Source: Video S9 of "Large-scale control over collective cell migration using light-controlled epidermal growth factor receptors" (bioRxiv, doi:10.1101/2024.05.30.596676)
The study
The authors express OptoEGFR, the EGF receptor's intracellular domains fused to a membrane tag, FusionRed and a Cry2 module that clusters under 450 nm light, in cultured human cells. They shine blue light on chosen parts of cell layers and film how the cells respond.

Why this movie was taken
Earlier experiments used simple light shapes inside a tissue, at its edge or over all of it. Here one complex pattern covering both interior and edge positions is applied to a circular tissue of RPE-1 OptoEGFR cells (human retinal pigment epithelium), for comparison with a simple mathematical model. The single grey channel is FusionRed, which marks OptoEGFR expression and localization. The light pattern is not drawn on the frames. The default light schedule in the study is 5 s per min. The regular grid of dim background patches is probably shading from stitched fields. Single panel; clock in hh:mm, 00:00 to 48:30, one frame about every 10 min. Scale bar 1 mm.

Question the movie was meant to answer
How do the shape of the tissue and the distribution of its cells change, if at all, over time under a complex light pattern?

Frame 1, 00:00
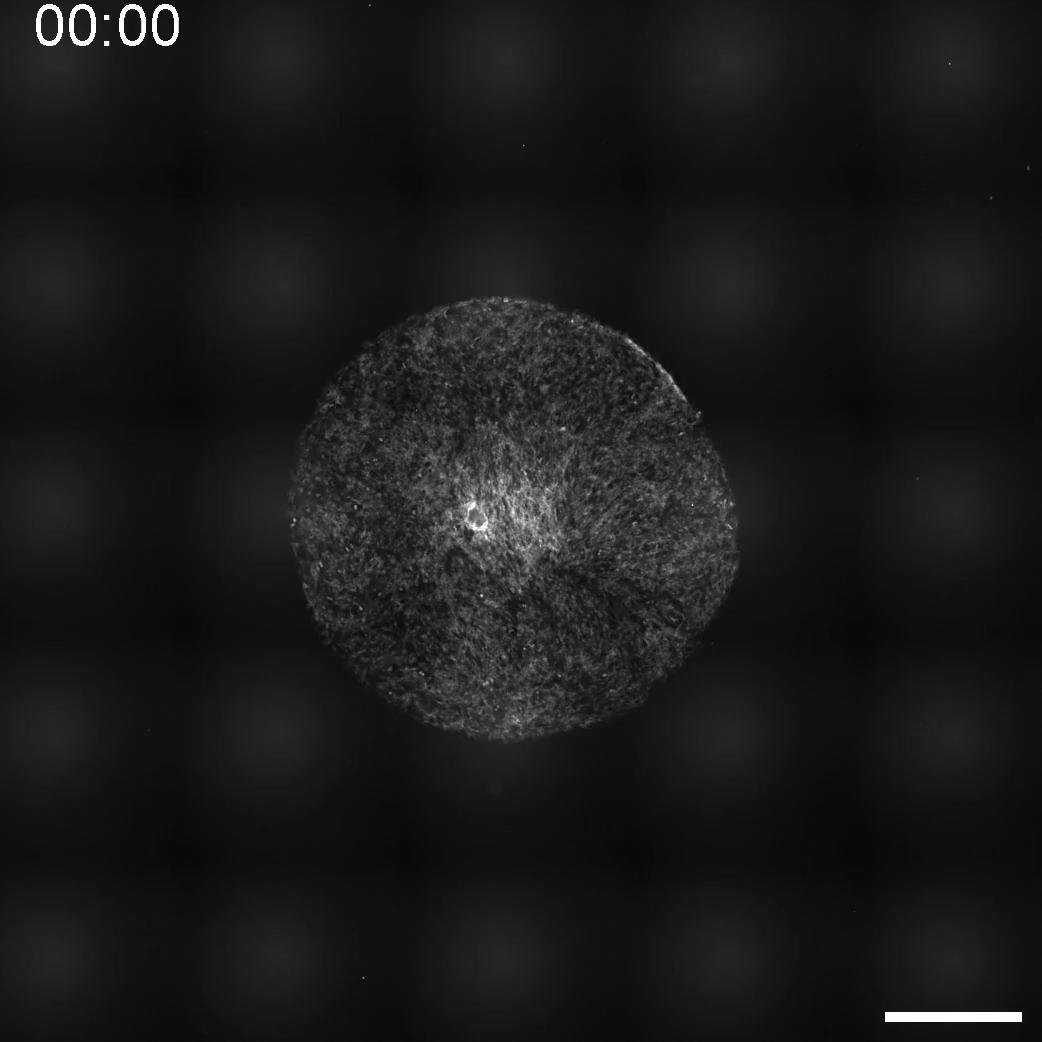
RPE-1 epithelial cells form a disc-shaped monolayer with a free edge all round, about 3.3 mm across and probably many thousands of cells. Natural EGF receptors dimerize on binding ligand and phosphorylate each other's tails, feeding Ras-Erk and PI3K signalling that promotes protrusion, migration and growth. OptoEGFR has no ligand-binding domain; blue light clusters its Cry2 modules and so brings the kinase domains together. Cry2 clusters fall apart within minutes in the dark, so repeated pulses should keep signalling on only where light falls. The experiment asks whether a pattern crossing interior and edge makes cells redistribute and remould the outline, given that edge cells have open space to enter while interior cells are hemmed in by neighbours.

For now the tissue is nearly round and its margin compact, with no lobes or outgrowths, so no patterned response is visible. The cells look elongated and locally aligned, as RPE-1 cells often are when crowded. FusionRed is brightest in a central patch, most strongly around a small ring-like hole, and along one short arc of the margin; just beside the hole lies a patch that is dim from the start. The central patch probably reflects denser or piled-up cells left from seeding, though higher expression could look the same; FusionRed reports where receptor is, not whether it is active.

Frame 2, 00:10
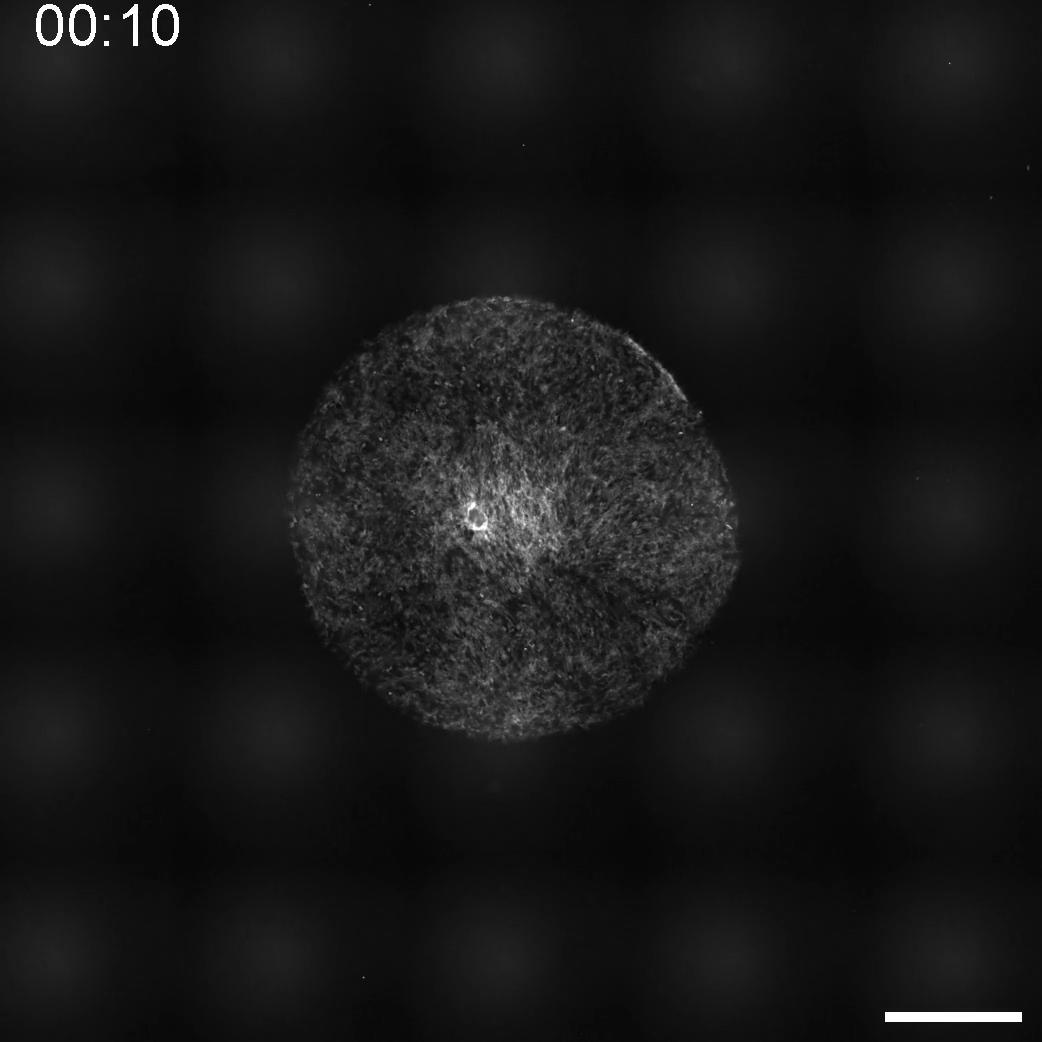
The tissue has not visibly changed shape or redistributed its cells in these ten minutes: its margin stays round and compact, and the dense-looking centre, the hole and the FusionRed-rich arc of edge cells all stay in place.

That does not mean the cells are not responding. In other optogenetic receptor systems, Cry2 clustering takes seconds to a minute or so and Erk activation follows within minutes, so lit cells could already be signalling if the pulses have begun. FusionRed at this magnification would not resolve receptor clusters and does not report kinase activity. Movement is the slower step: cells must remodel actin and adhesions, then travel. RPE-1 cells typically crawl at tens of micrometres per hour, so ten minutes allows roughly a cell length or less, hardly detectable in a disc over 3 mm wide. Any remodelling of the outline should therefore take hours.

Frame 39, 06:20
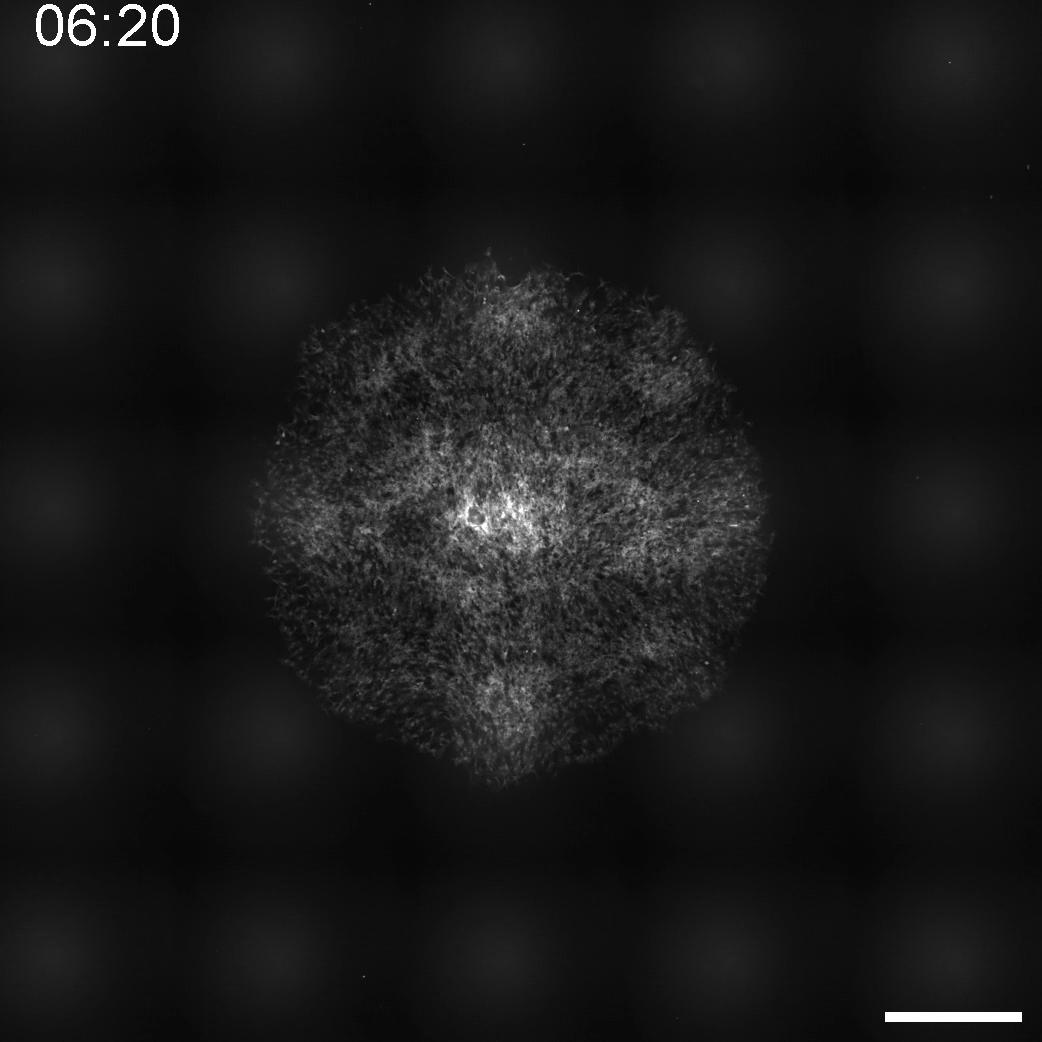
The tissue has begun to flow: its cells spread outward all round and also gather into regularly placed dense zones. It widens from about 3.3 to 3.8-3.9 mm, so the edge advances roughly 30-50 µm/h, too soon for proliferation to be the main cause. The compact margin frays into protruding cells within hours, and the FusionRed-rich edge arc breaks up.

By about 03:20, denser patches appear just inside the edge, and by 06:20 four lie opposite one another in pairs, with another on the former arc's flank. A dense band crosses the middle. The outline bulges most beside the lowest patch. Cells in the outer tissue drift outward at up to about 25 µm/h and veer sideways toward the nearest patch, while those just above and below the central band creep inward at a few µm/h and the centre hardly moves. Such opposed flows show real relocation rather than higher expression alone, and their symmetry suggests cells are gathering in lit zones, though the pattern is not drawn.

Advance in every direction suggests basal free-edge migration with OptoEGFR biasing it locally: an unlit disc in the same study (Video S5) also spreads, at about 25-35 µm/h. The study attributes its light-driven movements mainly to PI3K, which this movie cannot test.

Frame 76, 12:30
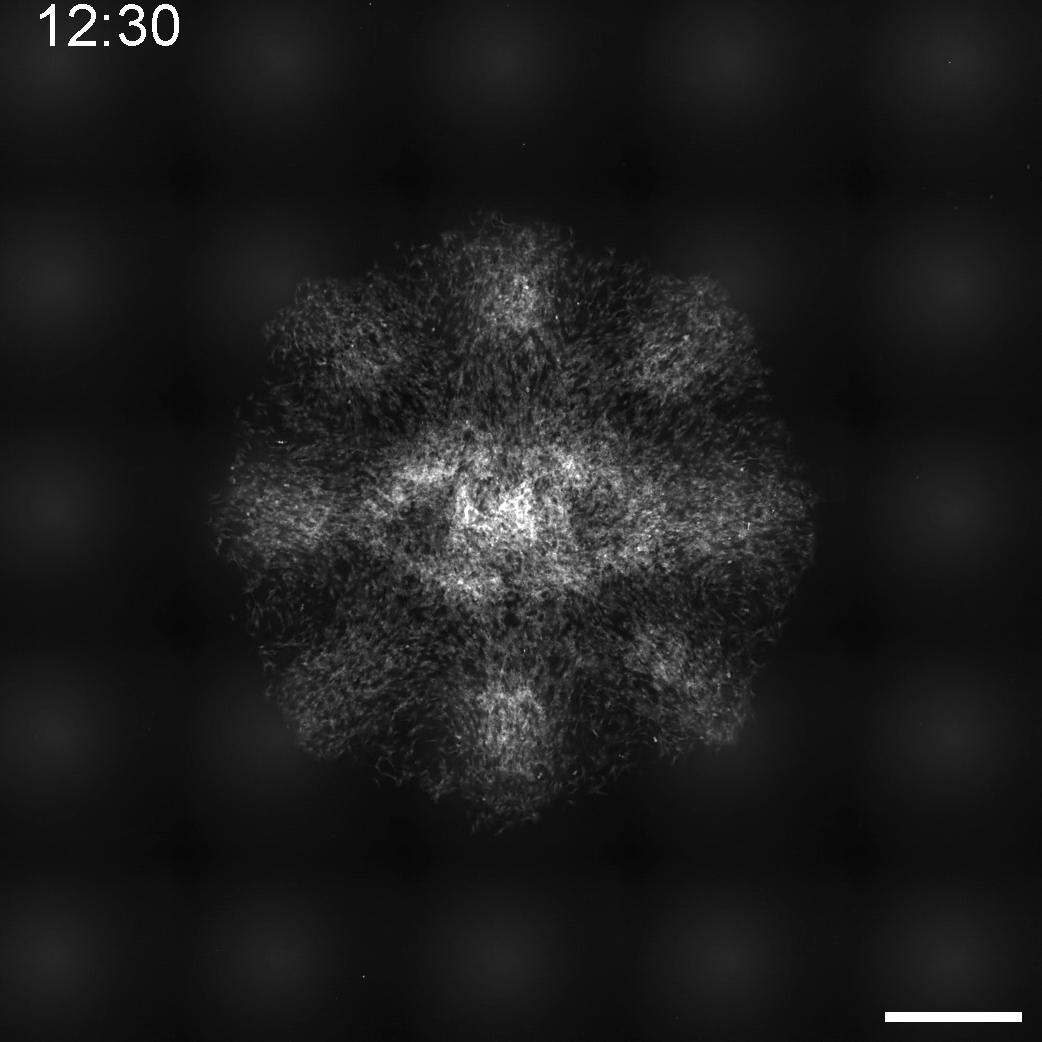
The tissue sorts its cells into a sharper pattern while continuing to spread. The earlier "dense band" resolves into a lens-shaped ring of cells around a dense core, with sparser pockets on either side of the core. Around it, the dense zones near the margin become eight, the lower-left one weakest. The small central hole loses its ring shape as core cells rearrange.

Cells now flow in two opposite directions. Those just above and below the ring creep toward it at about 6 µm/h, while beyond roughly 0.9 mm from the centre they stream outward through the peripheral zones at 25-40 µm/h and drift in from the flanks. The sheet is therefore being pulled apart between ring and spokes. The upper and lower zones keep their position although cells pass through them, as expected if a fixed light pattern, rather than a fixed set of cells, defines them. The pockets have not emptied: the left is about as dim as at the start and the right slightly brighter, while the ring around them roughly doubles. Cells straddling a light boundary probably protrude more on their signalling side, biasing their crawling across it.

The disc reaches about 4.4-4.5 mm, its lobes advancing about 50 µm/h and the margin between them about 40. The margin bulges beside many of the dense zones, probably because lit edge cells can push into open space. Some division is possible by now, but cannot be resolved here.

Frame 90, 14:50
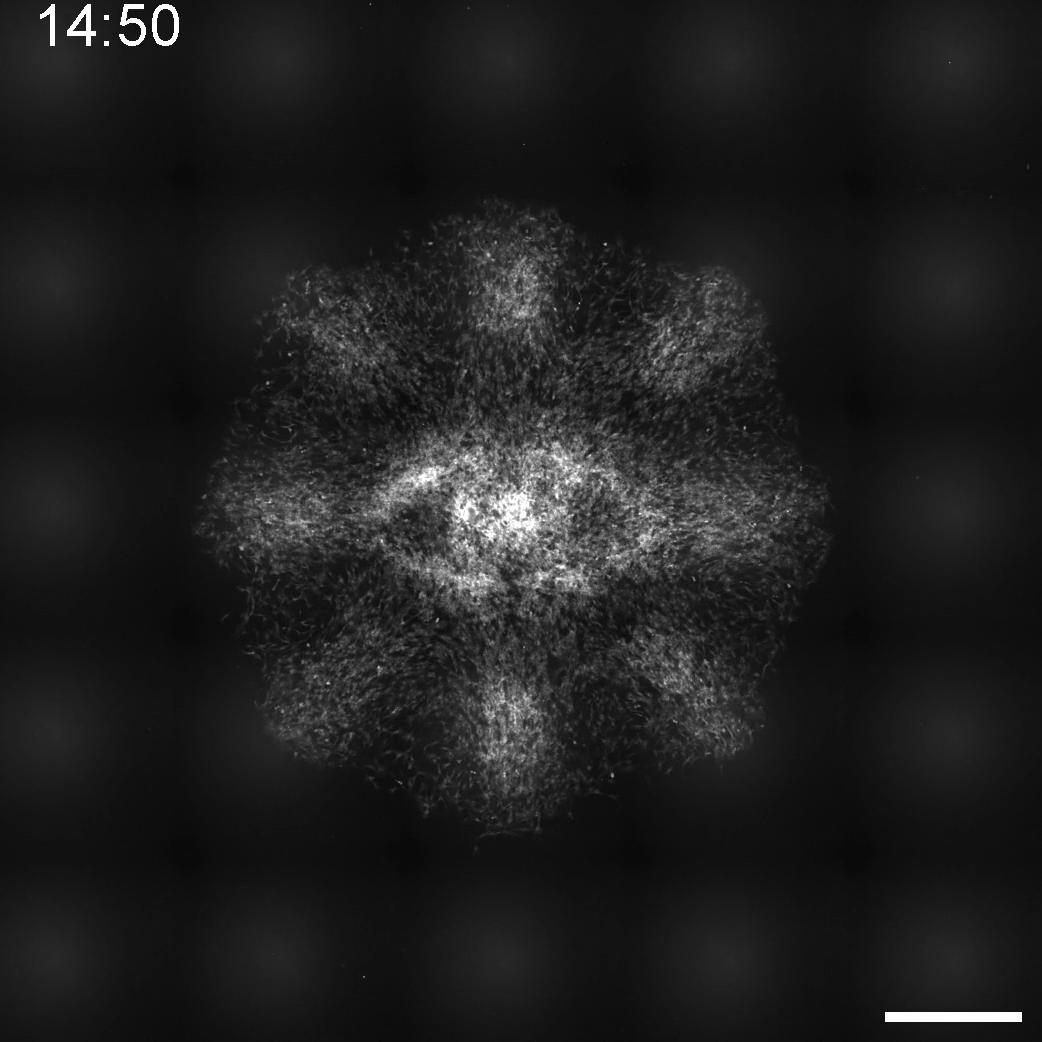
The cells keep concentrating into the existing pattern rather than forming new zones, and the change is gradual. In the interior, the core fills in to a compact cluster and the small hole shrinks to a dim spot. The ring around it tightens into narrower arcs, clearest on its upper left flank, while the pockets beside the core stay sparse. These cells have no open space to enter, yet those just outside the ring above and below it still creep inward at about 4 µm/h, so neighbours are being drawn in, probably across a light boundary. Higher receptor levels could still add to the FusionRed signal.

At the periphery, the weak lower-left zone becomes more distinct, and several zones now extend outward like spokes. Cells stream outward along them at about 25-37 µm/h, against about 15-19 µm/h in the tissue between, and cells on the flanks drift toward them at about 7 µm/h. The spokes are thus fed from behind and from the sides, giving eight shallow lobes with less advanced margin between. The disc reaches about 4.7 mm, its lobes advancing roughly 25-50 µm/h. Even the margin between lobes advances, at nearly 30 µm/h, so basal spreading probably continues there.

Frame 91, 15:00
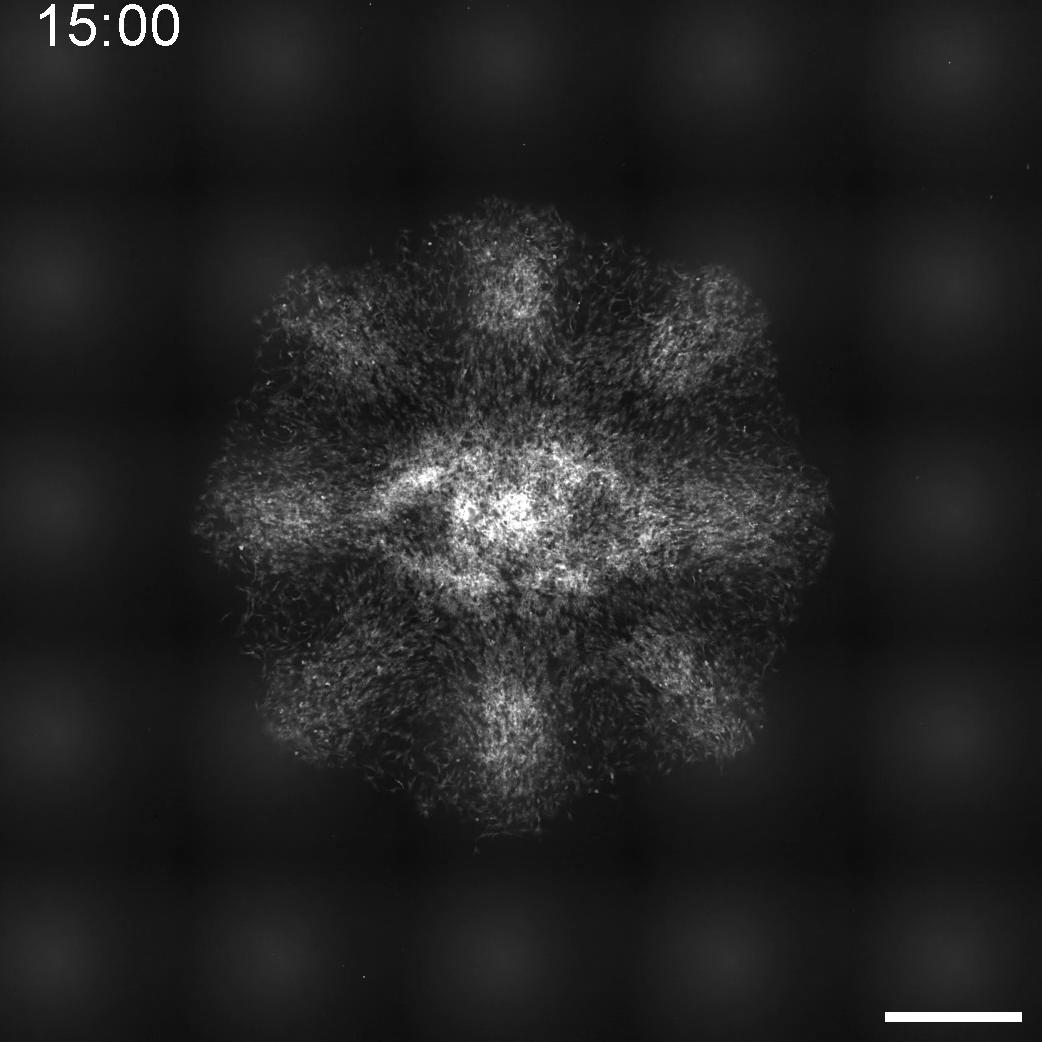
The tissue holds its eight-lobed form over these ten minutes, with no visible net redistribution: the core, the arcs around it, the sparse pockets and the peripheral zones all keep their places. At the earlier edge speed of 25-50 µm/h, cells would advance only about 4-9 µm, less than a cell length, so this stillness is no sign that migration has stopped. The frame looks brighter everywhere, including where there are no cells, so this is no new accumulation.

Cell orientation fits the way the pattern is fed. Between the core and the upper zone, the cells lie elongated along the line joining them, while those in the gaps beside that zone are sparser and less uniformly aligned. Over the preceding hours this stretch has been parting, its inner cells drifting toward the ring and its outer cells streaming up the spoke. Cells being drawn out between two opposed flows should elongate along that axis, although crowding could also align them.

A small dim spot persists within the core, the remnant of the original hole.

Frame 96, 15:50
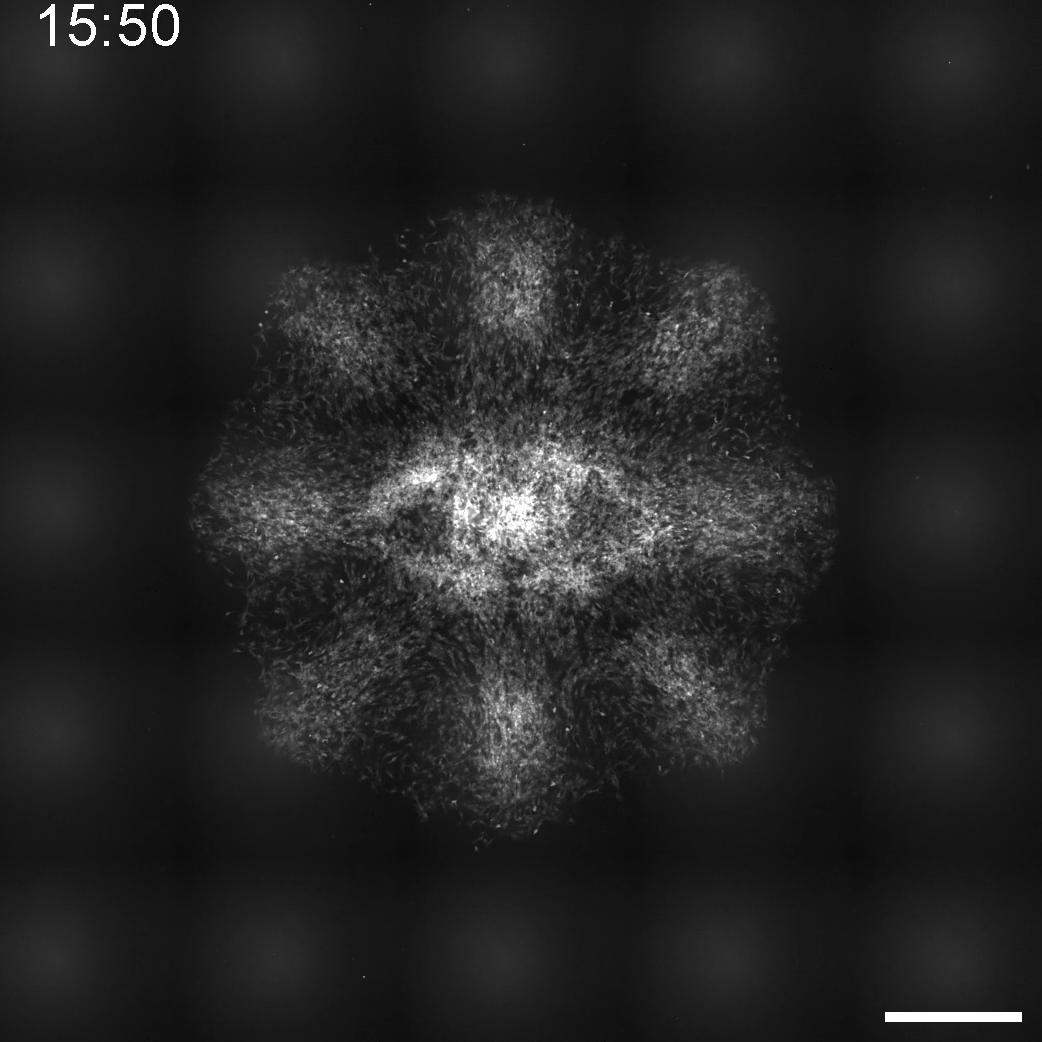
The tissue keeps refining the same pattern, slowly, with no new zones forming. In the interior, the right-hand pocket becomes a little better defined as the cells bounding it form a clearer arc. The core beside the pockets has fairly straight, abrupt flanks. Freely spreading cells would tend to blur such borders, so their persistence suggests a bias held at a fixed light boundary, although differences in receptor level could sharpen the FusionRed contrast too.

In the lower tissue, cells in the spoke lie along its length, while those in the neighbouring gaps line up in curves that bend around the sparse areas. The sheet moves along these curves: cells in the gaps drift outward at about 13-15 µm/h while edging toward the nearest spoke, then join the stream inside it, which runs outward at about 25-30 µm/h. The curves thus trace the supply route into the spokes. Just outside the ring, cells still creep inward at about 3 µm/h.

The free edge creeps outward by roughly 15-40 µm in 50 minutes, within the earlier speed range, and the eight lobes persist. Basal migration therefore seems to continue alongside the patterned gathering.

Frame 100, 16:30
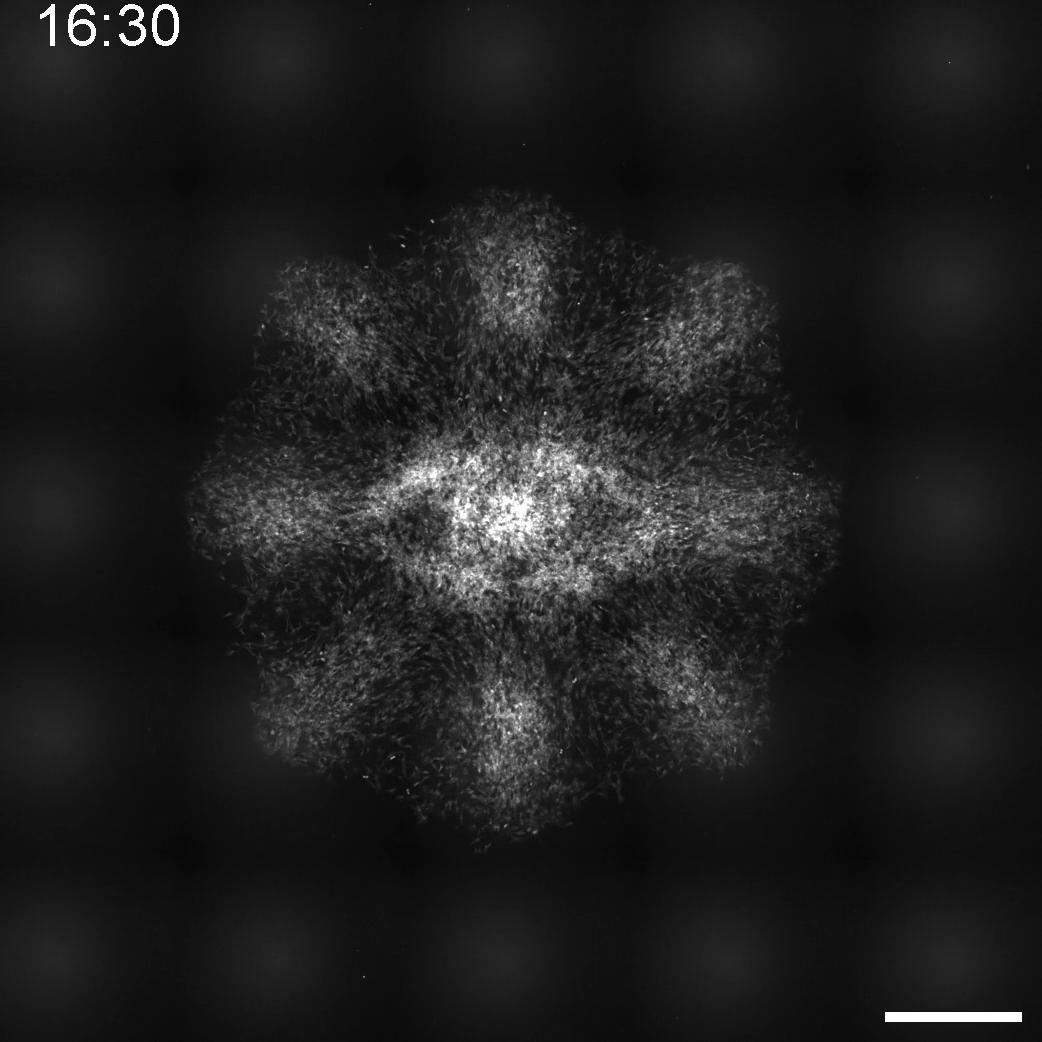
The tissue stays in its established state, with cells held in the same core, ring and eight peripheral zones while the edge keeps spreading. The margin advances roughly 30-40 µm at the left, right and upper lobes, about 45-60 µm/h, so migration has not slowed from its earlier rates.

Inside, the layout is unchanged: the arcs look slightly softer, but the pockets stay as sparse relative to the ring as before and the core keeps its straight flanks. The steadiness hides continued movement in the outer tissue. Cells still stream along the spokes at about 25-30 µm/h, about twice as fast as in the gaps, and slip sideways into them, whereas the core is nearly motionless and the tissue just outside the ring drifts inward only slightly. The spokes are therefore standing patterns that moving cells pass through, while the core is closer to a crowded, jammed cluster. Individual cells cannot be followed in the dense centre, so exchange across its borders remains possible.

